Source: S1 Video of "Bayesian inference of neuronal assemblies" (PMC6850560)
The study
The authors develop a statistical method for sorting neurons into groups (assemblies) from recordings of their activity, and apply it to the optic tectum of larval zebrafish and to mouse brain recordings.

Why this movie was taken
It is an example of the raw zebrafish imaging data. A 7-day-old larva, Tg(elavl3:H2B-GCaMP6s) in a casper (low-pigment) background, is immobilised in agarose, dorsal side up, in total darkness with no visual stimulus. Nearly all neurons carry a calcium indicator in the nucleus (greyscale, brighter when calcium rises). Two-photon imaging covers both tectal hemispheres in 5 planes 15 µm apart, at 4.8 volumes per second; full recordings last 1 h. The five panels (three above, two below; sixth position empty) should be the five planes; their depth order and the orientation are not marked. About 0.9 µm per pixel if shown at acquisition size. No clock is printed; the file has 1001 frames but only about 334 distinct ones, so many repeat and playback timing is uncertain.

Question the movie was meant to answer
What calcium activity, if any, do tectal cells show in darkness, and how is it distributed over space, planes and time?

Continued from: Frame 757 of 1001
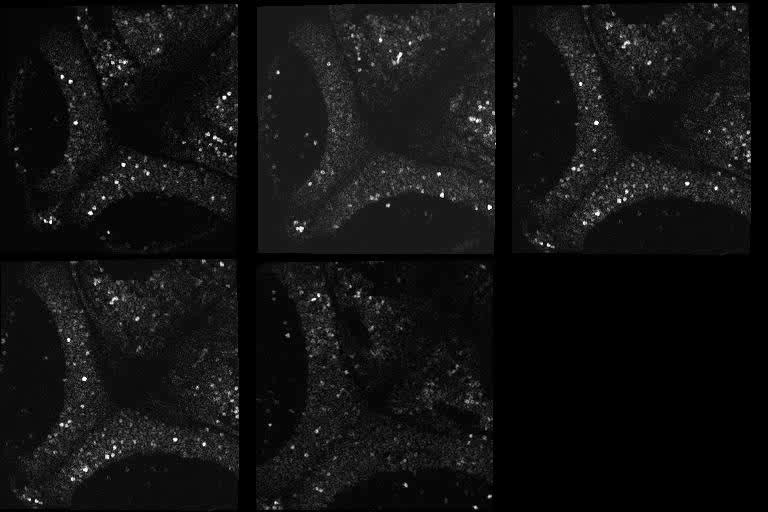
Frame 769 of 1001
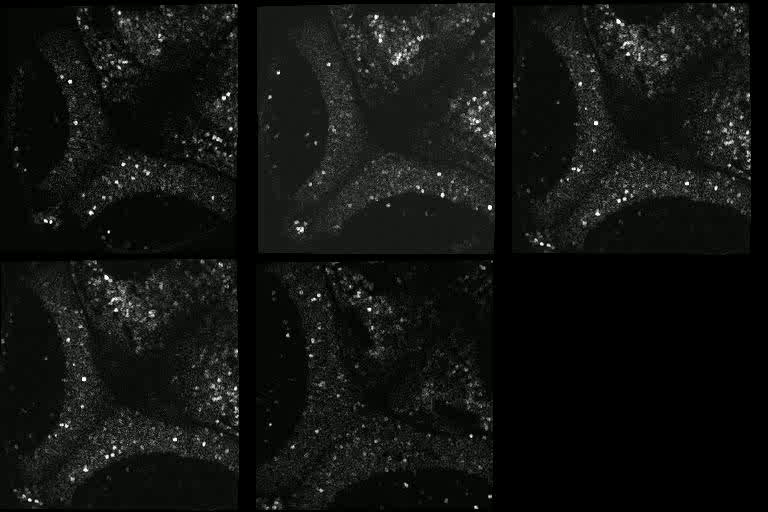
The presumed cerebellum and hindbrain fire a sixth broad event as local tectal activity fades. The opposite hemisphere's posterior group in the fifth panel dims steadily from about frame 759, and the small first-hemisphere group in the third plane weakens too. The wedge stays quiet until about frame 763, stirs at 765, and by 769 many nuclei on both sides are bright in the second and third planes. In the first plane the rise is weaker, and in the fifth panel it is mainly beside the opposite hemisphere. No compact tectal group joins in.

The responding wedge nuclei are largely those that responded near frames 328 and 484, which strengthens the case for a common drive recruiting much the same cerebellar and hindbrain circuit, possibly around an attempted swim. As at frames 484 and 566, the event arrives while a tectal burst is fading. Tectal output or a shared brain state might favour it, but tectal bursts are frequent enough for overlap by chance, and most have no such sequel.

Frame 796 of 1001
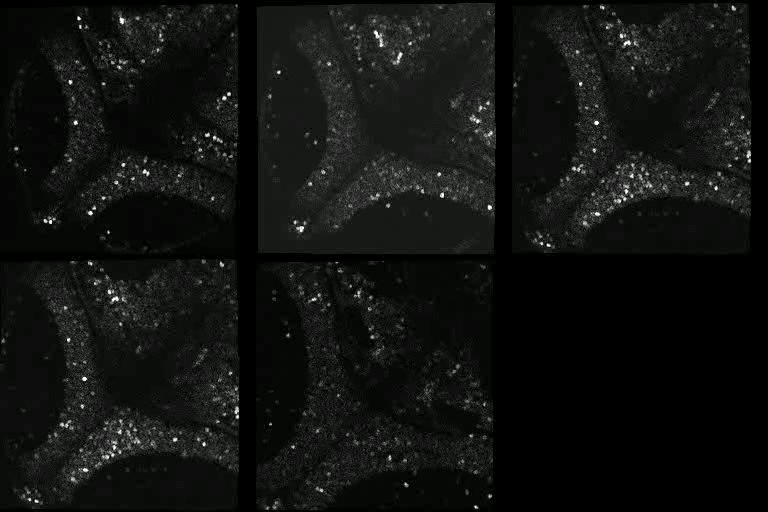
The tectum ignites another compact burst after the broad cerebellar and hindbrain event has died away. Wedge neurons on both sides dim from about frame 773 and are mostly down by frame 787, leaving a few persistently bright nuclei. Periventricular neurons in the first hemisphere stay sparse until about frame 791. By frame 796, many along its anterior-to-crest stretch are bright together in the third plane, with little change in the fifth panel and no matching burst opposite. So sharp an onset after a quiet gap suits local recurrent excitation crossing a threshold.

The active nuclei overlap most with the frame 193 and 221 groups and share many with frame 44, but fewer with frame 472, whose burst lay nearer the anterior end. So this stretch of tectum probably holds overlapping assemblies rather than one unit that always fires whole. In the dark, spontaneous activity of some tectal assemblies has been linked to brief tail movements (PMC6021757), so a relation between such bursts and wedge events is plausible. But tectal groups fire so often that one would follow most wedge events within a few tens of frames by chance.

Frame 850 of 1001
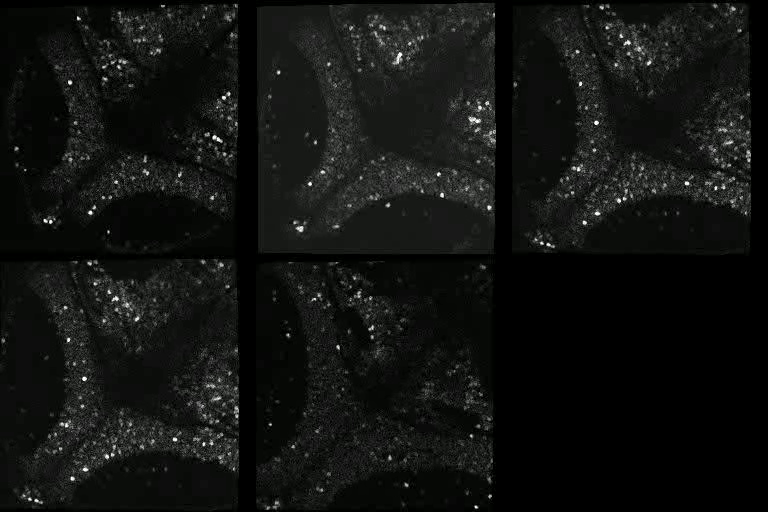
The presumed cerebellum and hindbrain begin a seventh broad event, with a posterior tectal group firing just ahead of it. The first hemisphere's anterior-to-crest group peaks near frame 799 and dims by about frame 814. A single nucleus in the adjoining neuropil brightens near frames 801 to 805, after the burst's onset, and then fades, as a superficial interneuron driven by it might. A weaker, more spread-out rise along the same band around frames 821 to 832 then eases, so the assembly does not re-ignite at full strength.

By frame 845 neurons at the first hemisphere's posterior end are bright together in the third plane. The wedge is still quiet then, but by frame 850 many of its neurons on both sides have begun to brighten, clearest in the second and third planes. The posterior group therefore leads by a few frames. Tectal output reaching the hindbrain could contribute, or both may answer one drive with different delays; a single sequence cannot decide. Tectal landmarks stay in place to within a pixel, so a shift of the brain is unlikely to produce either rise.

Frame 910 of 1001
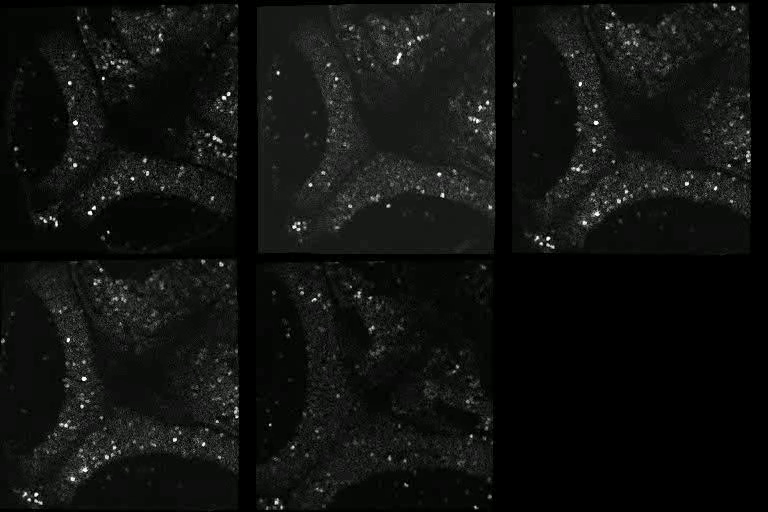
The presumed cerebellum and hindbrain complete their seventh broad event in two steps, and the tectum settles into weak, scattered firing in both hemispheres. Wedge neurons on both sides peak near frame 857, begin to dim, then rise again near frame 871, clearest in the second and third planes, before falling away by about frame 890. The second rise engages a partly different set of nuclei, so the drive probably came twice rather than once, perhaps as two attempted swims in succession, though behaviour is not shown. The first hemisphere's posterior neurons in the third plane fall to about half by frame 857 and do not rise again with the second step, so that tectal group is not tied to the wedge.

From about frame 880, scattered periventricular neurons rise modestly in the opposite hemisphere. By about frame 907 a small group also stands out toward the first hemisphere's anterior end in the third plane. None becomes a strong compact burst, so a broad wedge event does not reliably ignite an assembly; recurrent excitation probably stays below threshold.

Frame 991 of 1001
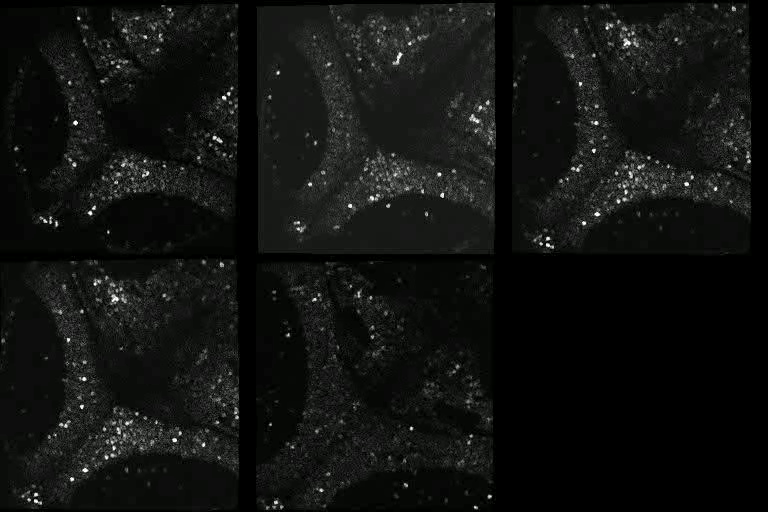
The tectum ends the interval with one of its clearest bursts, from a crest site that fires twice around an eighth cerebellar and hindbrain event. By frame 937 periventricular neurons at the first hemisphere's crest, beside the wedge, brighten together in the first three planes, then dim. At frame 941 a strong compact group fires at the opposite hemisphere's presumed anterior end in the fifth panel, with nearly all the nuclei that were active there at frame 532. By frame 951 wedge neurons on both sides are bright in the second and third planes; tectal nuclei jolt by less than half a pixel at its onset near frame 947, which would fit a slight twitch. As the wedge fades, the opposite hemisphere's posterior-to-middle stretch and the first hemisphere's middle-to-posterior stretch brighten in the third plane near frame 963, and the opposite posterior end follows in the fifth panel near frame 971.

By frame 991 the crest group has returned more strongly, with no compact burst opposite. Most nuclei active there at frame 937 fire again, and many also fired at frame 82, so much the same assembly has probably reignited. The wedge event and the bursts between may reflect a passing arousal or motor state.

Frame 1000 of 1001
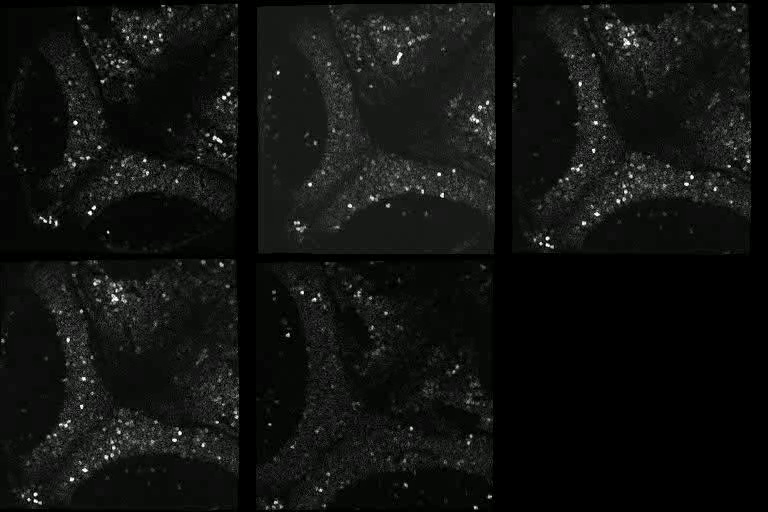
The tectum's crest burst is dying away as the recording sample ends. Periventricular neurons at the first hemisphere's crest dim together and gradually in the first three planes, with no bright front moving along the band. By frame 1000 the group is close to its scattered background, leaving mainly the nuclei that were already persistently bright. A shared decline in place is what slow nuclear calcium clearance and GCaMP6s unbinding would leave after a brief collective discharge. Inhibition or fatigue probably stopped the firing earlier, but the indicator cannot show when.

Two isolated neuropil nuclei beside the crest fade along with the burst, as superficial interneurons active with it would. In the fifth panel, one neuron near the opposite hemisphere's posterior end brightens sharply from about frame 997 while its neighbours stay quiet. Single-cell firing like this is not an assembly burst, and the movie ends too soon to show whether more will join. The wedge stays without a broad event, so this burst has not been followed by one so far.

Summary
The larval tectum generates its own activity in darkness. Among mostly quiet periventricular neurons, local groups brighten together and then fade, about 40 times in the movie. Recurrent excitation probably ignites them and inhibition or fatigue ends them, while nuclear calcium and GCaMP6s prolong the signal.

In the first hemisphere, bursts appear at the presumed anterior end (frames 159, 472), between it and the crest (44, 221, 796), at the crest beside the wedge (82, 700, 937, 991), in the middle (25, 49, 109, 499) and at the posterior end (88, 253, 401, 475, 497, 617, 845). The opposite hemisphere fires near where the bands meet (53, 556), toward its anterior end (532, 613, 677, 723, 941) and posteriorly (377, 419, 439, 508, 627, 685, 705, 759, 963, 971). Sites mostly jump and recur. The nearest thing to a sweep is the posterior, middle and anterior sequence in the opposite hemisphere at frames 505 to 532.

The presumed cerebellum and hindbrain instead brighten broadly on both sides, near frames 129, 245, 328, 484, 566, 769, 850 (with a second rise at 871) and 950. These events probably share a common drive, perhaps attempted swims. By frame 1000 the last crest burst is fading. Times are frame numbers because playback rate is uncertain.

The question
The movie answers it largely. It clearly shows that tectal neurons are active without visual stimulation: most are dim at any moment, a few stay bright, and compact groups rise together for a short time. Frames 88, 221, 508, 677, 941 and 991 show this best. Activity is local along the band and usually stronger in one hemisphere.

The same nuclei do return. Twelve or thirteen of the 14 nuclei active at the opposite anterior end at frame 532 fire again at 677 and 941, and most of the crest nuclei active at 937 fire again at 991. Other sites overlap only partly, which suggests neighbouring or overlapping assemblies.

Distribution in depth is less certain, because the third and fourth panels show the same image and only four depths are sampled. Many posterior groups, and the recurring opposite anterior group, favour the fifth panel; crest groups favour the first three planes. The movie cannot show what drives the groups or whether they pass a statistical test for assemblies. That needs traces from the full recording.

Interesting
1. Broad two-sided wedge events recur eight times and mostly engage the same nuclei, usually without a compact tectal burst at onset. I am confident in the recurrence but not the cause. Attempted swims are plausible, since fictive swimming goes with hindbrain and some cerebellar activity (PMC4841782). Tectal nuclei jolt by under half a pixel at the onset near frame 947, too little to explain the brightening. Recording tail motor nerves during imaging would test this.

2. Posterior activity passes from the first hemisphere to the opposite one at frames 497–508 and 617–627, but in the reverse order at 377–401. Shared input with variable delay, or chance, is as likely as intertectal signalling, and known intertectal neurons are inhibitory (PMC6884480). Confidence is low. Lagged correlations over the full hour, then silencing intertectal neurons, would test it.

3. Isolated neuropil nuclei brighten around several bursts, for example near frames 472, 803 and 987. Each has its own time course, and one rises before the frame 472 burst, so they behave like real cells, probably superficial interneurons. They also fire outside bursts, so whether they limit or merely follow them is open. Labelling inhibitory cells and silencing them would test it.

